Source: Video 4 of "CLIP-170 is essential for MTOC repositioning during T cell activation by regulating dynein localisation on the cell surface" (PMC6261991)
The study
The authors use live fluorescence imaging of Jurkat cells (a human T cell line) to study how the microtubule-organizing centre is repositioned during T cell activation, and examine CLIP-170, a microtubule plus-end tracking protein, and the motor dynein.

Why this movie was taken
It is one of a set of two-colour movies pairing CLIP-170, dynein, dynactin or the T cell receptor complex. Here a Jurkat cell expresses dynactin (DCTN1)-mEGFP and wild-type CLIP-170-TagRFP-T. It was stimulated on a glass-bottom dish coated with anti-CD3ε/anti-CD28 antibodies and imaged by simultaneous dual-colour TIRF, which shows the region next to the glass contact surface. Panels, left to right: dynactin (grey); CLIP-170 (grey); merge (dynactin green, CLIP-170 red); enlargement of the boxed region of the merge. One frame per second, 30 frames, printed clock 0 to 29 s. Scale bars 5 µm (whole-cell panels) and 2 µm (enlargement).

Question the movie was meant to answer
Where are dynactin and CLIP-170 at the contact surface, how does each move, and how do their positions relate?

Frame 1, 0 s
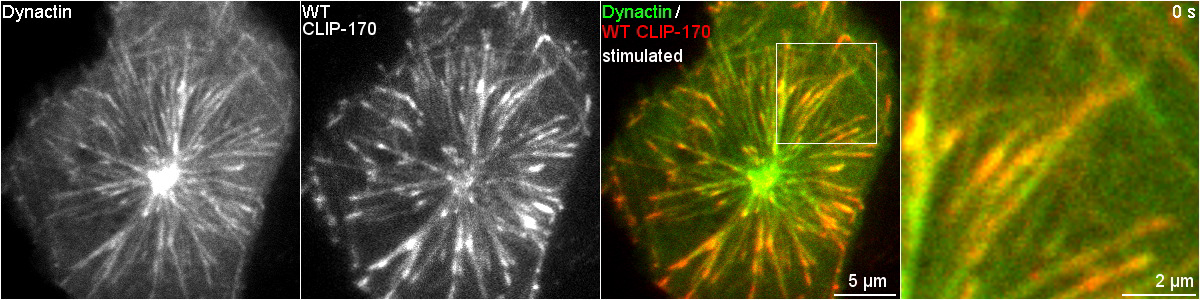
The T cell has spread on its activating antibodies and has its microtubule-organizing centre (MTOC) at the contact surface: dynactin forms an intense focus there, inside the thin TIRF layer, with microtubules radiating toward the cell edge. In T cells generally, receptor engagement draws the MTOC to the synapse, and dynein held at the cortex is thought to pull on microtubules by walking toward their minus ends. This cell probably completed that move before imaging, although an unstimulated cell in another movie of this study also shows a microtubule aster at the glass, so the position alone does not prove it. Dynactin is dynein's activating partner. CLIP-170 rides growing plus ends with EB proteins, and in its open form can bind DCTN1 (p150Glued; PMC12820607), so it could help load dynactin, and perhaps dynein, onto those ends.

Here CLIP-170 marks short radial streaks, many near the periphery, as expected for growing plus ends. It is also raised about 1.6-fold at the MTOC, where microtubules crowd together, but dynactin is raised at least 2.4-fold and saturates the display. Dynactin occupies many of the same streaks and also runs along microtubule shafts; expression of the tagged subunit may enhance that shaft binding. The two proteins therefore share plus ends, while dynactin is far more concentrated at the MTOC. Overlap in one frame does not prove binding. The following seconds will test whether the streaks move outward, whether both proteins travel together, and whether any dynactin stays still or moves inward.

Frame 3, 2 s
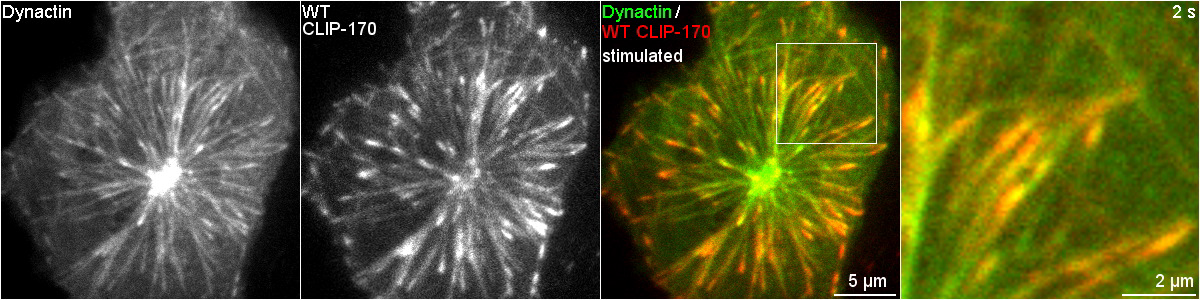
Microtubules are growing outward across the contact surface, and CLIP-170 and dynactin advance together at their ends. In the enlargement, the short streaks nearest the bundle move roughly half a micrometre per second away from the MTOC, and a streak nearer the cell edge also extends outward. That direction and approximate speed fit plus-end polymerisation, supporting the earlier reading of these streaks as growing ends. Because CLIP-170 exchanges rapidly at plus ends in other cells, the comet probably moves by new molecules binding at the tip and older ones leaving behind it, rather than by a motor carrying it.

One comet containing both proteins appears between 1 and 2 s where there was little signal before; its microtubule probably grew down into the TIRF layer, though resumed growth is also possible. Dynactin also remains along the shafts and at the MTOC, which stays in place. No inward dynactin run can be followed yet, so co-movement shows shared tips but not dynein pulling.

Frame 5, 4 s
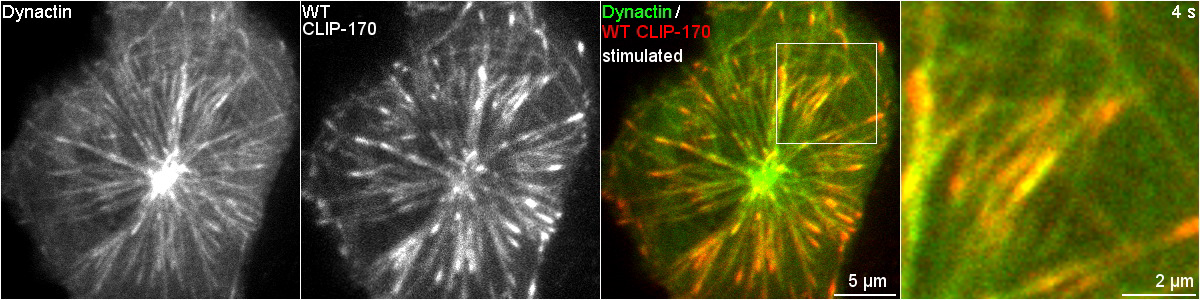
Microtubules keep polymerising toward the T cell's edge, with CLIP-170 and dynactin still sharing their growing ends. In the enlargement, the comet that appeared near the cell-edge side of the bundle continues outward, as does its dynactin-rich neighbour, both at roughly 0.3 to 0.4 µm per second. This is slightly slower than the earlier estimate but still fits plus-end growth. The outer comet's persistence favours a growing end that entered or resumed growth within the TIRF layer, rather than a passing flicker.

The neighbouring comet lengthens by 4 s as its front advances more than its rear. Two overlapping ends, or slower loss of bound protein behind the tip, could explain this. It also carries more dynactin relative to CLIP-170 than the outer comet, so the two proteins share ends without a fixed ratio, although dynactin on nearby shafts may contribute. The MTOC remains in place, and no inward dynactin run can be traced.

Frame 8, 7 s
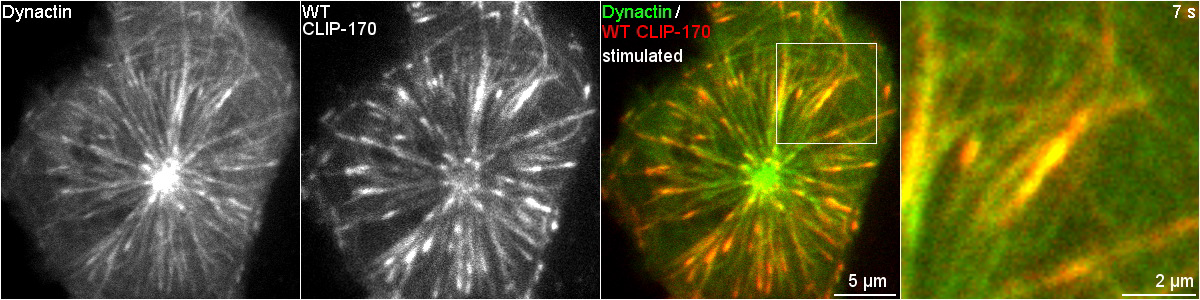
Most plus ends keep growing outward, but one grows back toward the MTOC. In the enlargement, a CLIP-170-rich end enters from the cell edge and advances inward along a curved path at roughly 0.4 µm per second from 4 to 7 s, with weaker dynactin on it. This microtubule has probably bent round at the cell edge, so its plus end now points inward. Its dynactin therefore moves inward on a growing end, which is not evidence of a dynein run.

The isolated comet beside the bundle advances outward about 1 µm in 3 s and keeps its compact, CLIP-170-rich form with dynactin, which fits steady polymerisation of one microtubule. A new comet appears behind the dynactin-rich neighbour by 5 s, follows nearly the same path outward and merges visually with its rear by 7 s. At least two plus ends therefore now share that path, making overlapping ends a stronger explanation for its elongated signal than slower loss of bound protein.

The outermost comet's bright tip fades between 4 and 5 s; growth may have paused, or the tip may have left the TIRF layer. A faint dynactin-bearing shaft remains on its line, but one lay there before the comet arrived, so it cannot show whether this microtubule persists or shrinks. The MTOC stays put.

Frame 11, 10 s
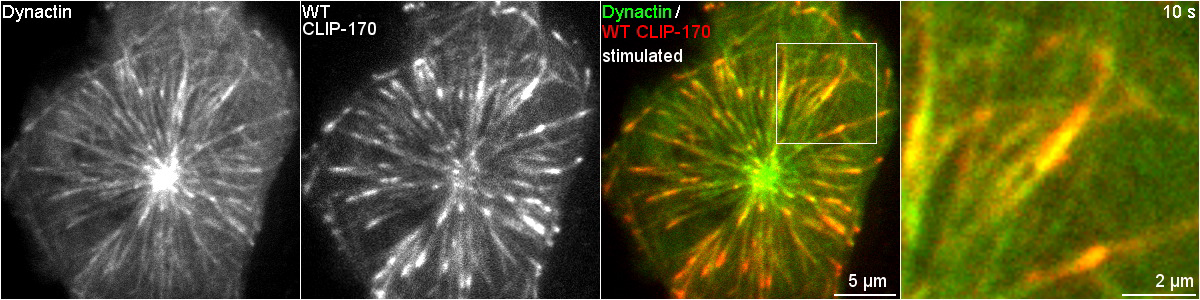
Two plus ends growing in opposite directions meet on one path. In the enlargement, the end that came in from the cell edge continues toward the MTOC along its curved track, and by 9 s its CLIP-170 joins the outward-growing front on the shared path. The apparent jump of that front at 9 s therefore includes a second end arriving from ahead, so its outward speed is uncertain. Behind the meeting point, the dynactin-rich segment advances less and a dynactin-dominated stretch is left behind it. CLIP-170 probably leaves ageing lattice while dynactin stays, although several microtubules overlap here.

The comet beside the bundle moves on about 1 µm but dims by 10 s, suggesting slowing growth or a tip leaving the TIRF layer. On the lower microtubule track, a comet hardly moves from 7 to 9 s, then appears about 0.4 µm farther out at 10 s. A second comet appears behind it at 9 s, so resumed growth or a second end catching up could explain the step.

The MTOC stays put. Weak dynactin accompanies the inward-growing end, but no inward dynactin run separate from a plus end emerges.

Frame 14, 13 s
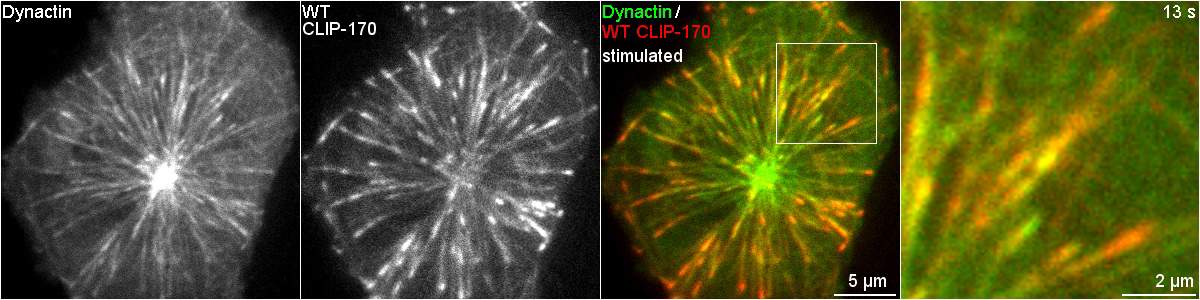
Plus-end growth now differs from one microtubule to the next. In the enlargement, the lower-track comet advances steadily outward at about 0.4 to 0.5 µm per second, remaining CLIP-170-rich with some dynactin. Its earlier hesitation is therefore over, and steady polymerisation has probably resumed.

On the shared path, the CLIP-170-rich front weakens by 13 s, consistent with slowing growth or a tip leaving the TIRF layer. Behind it, a focus containing both proteins barely moves from 11 to 13 s. This weakens the earlier idea that only dynactin stays on ageing lattice; a paused end or overlapping microtubules could hold both there.

Between these tracks, a compact dynactin-rich signal appears at 12 s and moves outward about half a micrometre in the next second, with CLIP-170 in nearly the same place. Dynactin's slight lead is mostly the two channels' shared offset of about 0.1 µm, which falls in the outward direction in this part of the cell. The signal could be an end entering the TIRF layer or dynactin-bearing cargo carried by kinesin; one step cannot separate these. The MTOC stays put, and no inward dynactin run is clear.

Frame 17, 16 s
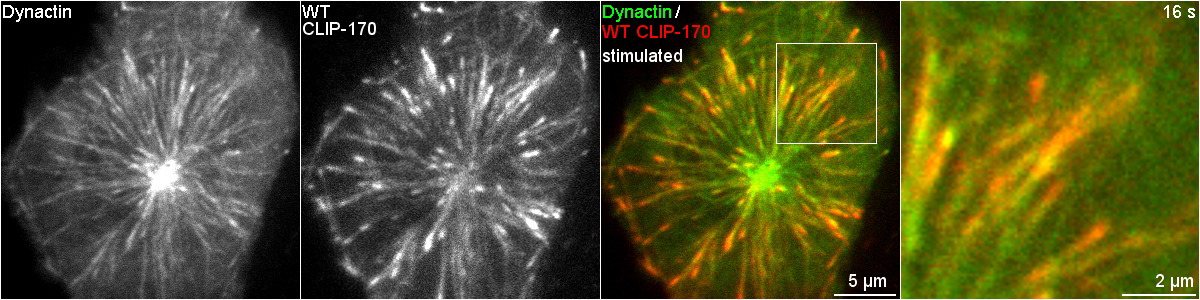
Microtubule plus ends keep elongating, and their dynactin-to-CLIP-170 balance changes as they grow. In the enlargement, the compact dynactin-rich signal between the two tracks continues outward at roughly 0.3 to 0.4 µm per second, becoming mixed and then CLIP-170-rich as its dynactin fades. This favours a growing end over the kinesin-carried dynactin cargo considered earlier. Beside the bundle, a long comet has by 16 s two CLIP-170 maxima nearly a micrometre apart, and dynactin is strong only at the front one. Two ends with different protein ratios therefore explain its dynactin-rich tip better than a single end with dynactin ahead of CLIP-170.

On the lower track, the leading comet loses its signal by 16 s while the one behind advances about 1 µm. Growth of the first end probably stopped, or its tip left the TIRF layer. On the shared path, the inner focus hardly moves, yet CLIP-170 strengthens ahead of it, suggesting that other ends are still growing there. The MTOC stays put, and no inward dynactin run is clear.

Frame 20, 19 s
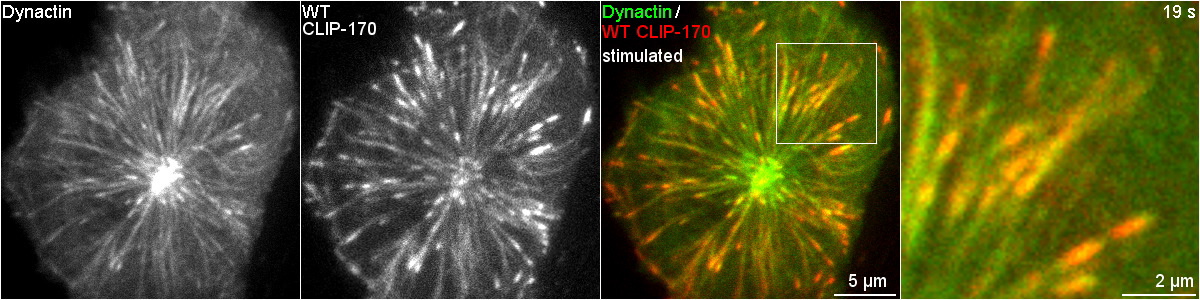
Microtubule ends continue to elongate even when their marker signal briefly weakens. In the enlargement, the leading comet on the lower track dims at 17 to 18 s but keeps moving outward, then regains CLIP-170 and some dynactin by 19 s, about 1 µm farther on. A CLIP-170-rich comet near the cell edge also dims at 17 s and recovers along the same line. These recoveries weaken the earlier tendency to read fading as a stop; tips probably tilt out of and back into the TIRF layer, although varying recruitment could contribute.

Behind the lower leader, a second comet brightens with abundant dynactin at 17 s and advances at roughly 0.5 µm per second, becoming relatively CLIP-170-rich by 19 s. Its protein balance therefore changes during growth.

On the shared path, the inner edge of the mixed signal shifts inward, but separate foci containing both proteins appear there, so newly arriving ends explain this better than a dynein run. The MTOC stays put.

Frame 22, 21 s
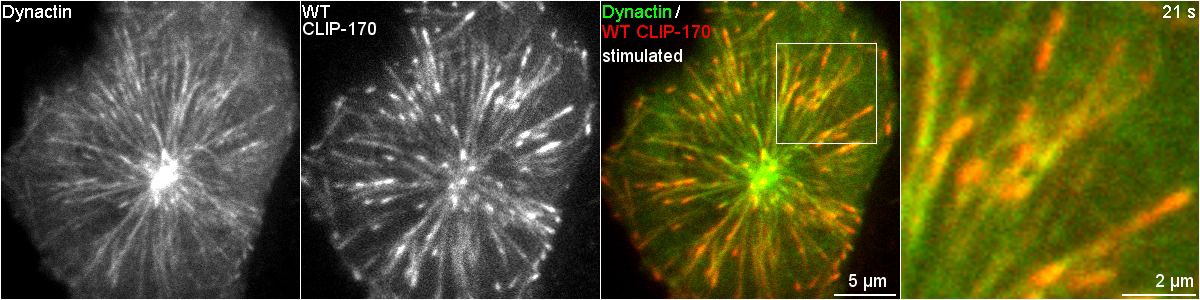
Several microtubules are growing toward the cell edge along shared paths, one behind another. On the lower track in the enlargement, the leading end advances about 1.1 µm in 2 s, slightly faster than before, and its CLIP-170 stretches into a longer tail with dynactin weaker along it. Faster growth can leave more fresh lattice behind the tip and so lengthen a comet, but the next end may also be merging with that tail. That second end dims and seems to slow by 21 s, while a third, carrying both proteins, follows. Each microtubule has one plus end, so this train implies several lying side by side.

Near the cell edge, a second CLIP-170-rich comet likewise brightens behind the first, and both move outward. Dynactin's slight lead at the lower leader's tip matches a uniform offset of about 0.1 µm between the channels, so the two proteins occupy the same place there within resolution. The inner focus on the shared path and the MTOC hold position, and no inward dynactin run is clear.

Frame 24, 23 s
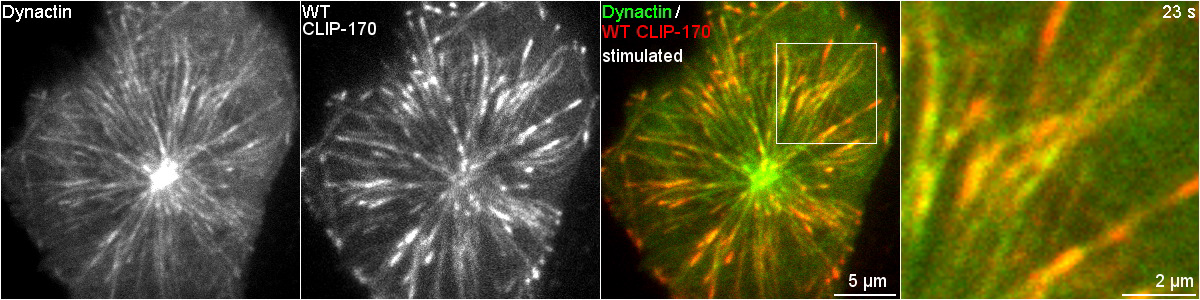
Plus ends keep elongating one behind another, and signals that looked single now separate into several ends. On the lower track in the enlargement, the leader is compact again as it nears the edge of the boxed region. The end behind it reappears as a separate CLIP-170-rich focus about 0.5 µm farther out each second, with the third, mixed comet following. This favours overlap of two ends over faster growth as the cause of the leader's long tail at 21 s.

Beside the bundle, an elongated comet likewise resolves by 23 s into a CLIP-170-rich front and a dynactin-rich focus behind it. Both have advanced at roughly 0.3 µm per second, so these are probably two ends with different protein ratios, although patchy binding on one microtubule is possible. Dynactin-rich spots within the bundle also shift outward, and kinesin-carried dynactin cannot be excluded there. Along the shared path, the mixed inner signal now extends outward, suggesting that ends there are growing again. The MTOC stays put, and no inward dynactin run is clear.

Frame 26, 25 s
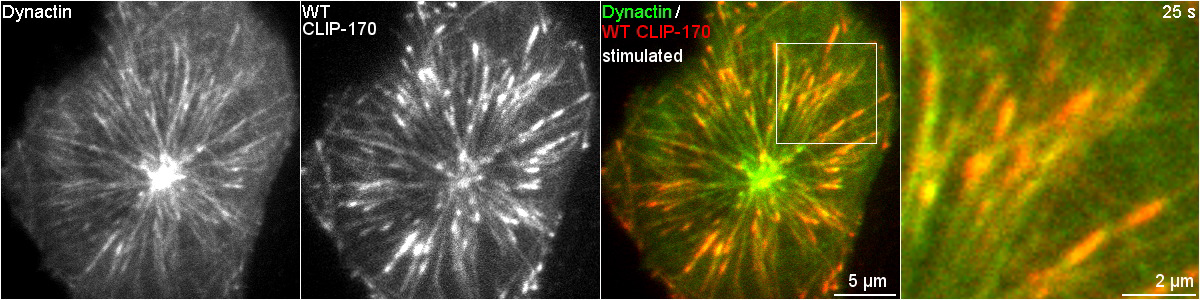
Microtubule plus ends keep growing, and the protein balance of several shifts toward CLIP-170 as they advance. On the shared path in the enlargement, one end that carried both proteins moves outward at about 0.5 µm per second, becoming brighter and longer in CLIP-170. More tip binding or a position closer to the glass could explain the brightening. A dynactin-rich patch nearby weakens by 24 s, so its dynactin is not stably held there.

An elongated mixed comet between the shared path and the bundle separates at 24 s. Its front part then advances about 0.6 µm in 1 s while the rear barely moves, indicating two ends growing at different rates. On the lower track, the leader has left the boxed region and the next two follow at 0.3 to 0.5 µm per second. Dynactin looks strongest toward the leading side of some comets, but this is the channel offset: once it is allowed for, both proteins peak together within about 0.05 µm. The MTOC stays put, and no continuous inward dynactin run appears.

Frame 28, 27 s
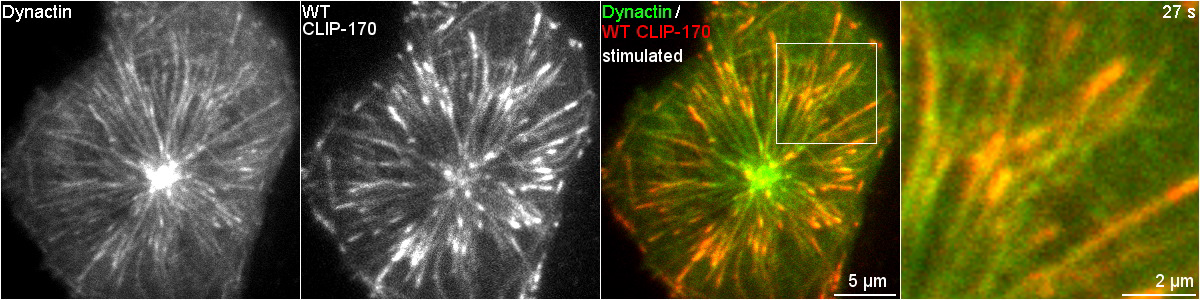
Plus ends keep growing toward the cell edge, and their signals strengthen or fade independently of their movement. In the enlargement, the CLIP-170-rich end on the shared path advances at roughly 0.5 µm per second for two more seconds, keeping a compact comet with some dynactin, so steady polymerisation continues. A comet closer to the cell edge flares in CLIP-170 at 26 s and dims at 27 s while still moving outward, again fitting a tip that changes depth in the TIRF layer.

The comet between the shared path and the bundle moves outward but loses dynactin, then CLIP-170, by 27 s; slowing growth or tilting could explain this. Nearer the MTOC, a focus containing both proteins brightens and shifts outward, probably a following end. On the lower track, the front comet reaches the edge of the boxed region and the one behind becomes a diffuse streak that cannot be resolved into single ends. The MTOC stays put, and no inward dynactin run is clear.

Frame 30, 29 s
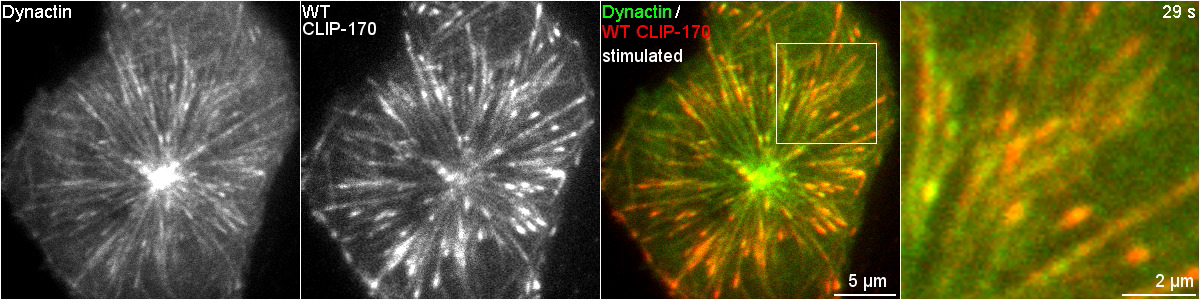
New growing ends enter view as older signals fade, so plus-end polymerisation across the contact surface continues to the last frame. In the enlargement, the focus nearer the MTOC moves outward at roughly 0.3 to 0.6 µm per second and changes from mixed to CLIP-170-rich. The shared-path comet also advances about 0.5 µm per second but dims. Just above the lower track, a weak comet brightens in both proteins while moving at a similar speed. On that track, CLIP-170 fades at the front while a dynactin-bearing shaft remains, consistent with a tip that has grown out of the box.

Within the bundle, a bright focus hardly moves from 28 to 29 s, at a site where dynactin has stayed within about 0.2 µm since 25 s, dimming at 27 s. CLIP-170 is bright there too, so a paused or newly arriving end fits better than dynactin held alone, although overlapping microtubules or cargo remain possible.

Over 29 s, both proteins advance outward together at many ends with varying ratios, and at least one end that curved back from the cell edge carried them inward. Dynactin also marks shafts and the stationary MTOC. This fits CLIP-170 helping recruit dynactin, but does not show that it is required or that dynein pulls: no inward dynactin run separate from a plus end was clear.

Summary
This stimulated T cell has its MTOC at the antibody-coated contact surface when imaging begins, and it stays there for all 29 s, so the movie shows the docked state rather than the MTOC's journey. An unstimulated cell in another movie of the study also has an aster at the glass, so this position alone does not prove relocation. Microtubules radiate from the MTOC and most plus ends grow toward the cell edge, the followed comets at about 0.3 to 0.6 µm per second. At least one end, probably on a microtubule bent round at the cell edge, grows inward at about 0.4 µm per second from 4 to 9 s and meets an outward-growing front. CLIP-170 and dynactin mark these ends together. The comets probably persist by exchange, with molecules binding fresh lattice at the tip and leaving behind it.

Growth is not synchronous. A lower-track comet hesitates from 7 to 9 s, then advances. Some ends dim at 17 to 18 s and recover farther out, so fading often probably reflects tilting out of the TIRF layer. From 19 to 25 s, several ends follow one another along shared paths. New comets still appear at 29 s.

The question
The movie answers the question largely for position and movement. Both proteins occupy growing plus ends: about 90% of CLIP-170 comets have a local dynactin signal, against 15% of control positions rotated to either side. Dynactin also lies along shafts and dominates the MTOC, where CLIP-170 is raised more modestly. The two move together at many ends (0 to 4, 10 to 13 and 25 to 29 s), with varying ratios. Dynactin's apparent lead at many tips is a uniform channel offset of about 0.1 µm; several clear comets show both proteins peaking together once it is allowed for.

Co-movement fits CLIP-170 recruiting dynactin but does not prove binding or dependence. Silencing CLIP-170 in HeLa cells makes p150Glued more diffuse (PMC12820607), yet in vitro EB1 and dynactin can bring dynein to growing ends without added CLIP-170 (PMC5413349). Dynein is not labelled here, and in the study's dynein movie the light chain correlates only weakly with CLIP-170 (about 0.2, against 0.75 for dynactin here), so dynactin cannot stand in for dynein. Inward dynactin was clear only on an inward-growing end, so pulling remains untested.

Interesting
1. Growing ends lose dynactin relative to CLIP-170 farther from the MTOC: across the cell, the comet ratio roughly halves from 2 to 4 µm to 10 to 13 µm, mostly because dynactin falls. Dynactin may leave the tip, or shaft dynactin near the MTOC may add to the early signal. I am fairly sure of the shift, but unsure of its cause. Endogenous tags, faster imaging and a CLIP-170 mutant unable to bind DCTN1 would test this.

2. A plus end grows back toward the MTOC from the cell edge (4 to 9 s). Its dynactin moves inward without any need for dynein, so inward motion alone is a poor test for a dynein run. I am sure of the direction, but less sure how the microtubule came to bend. A tubulin label and labelled dynein would help.

3. Plus ends follow one another along shared paths (19 to 25 s), suggesting microtubules grow side by side, perhaps guided or cross-linked. I am fairly sure there are several ends, but unsure they are bundled. Super-resolution or electron microscopy would show this.

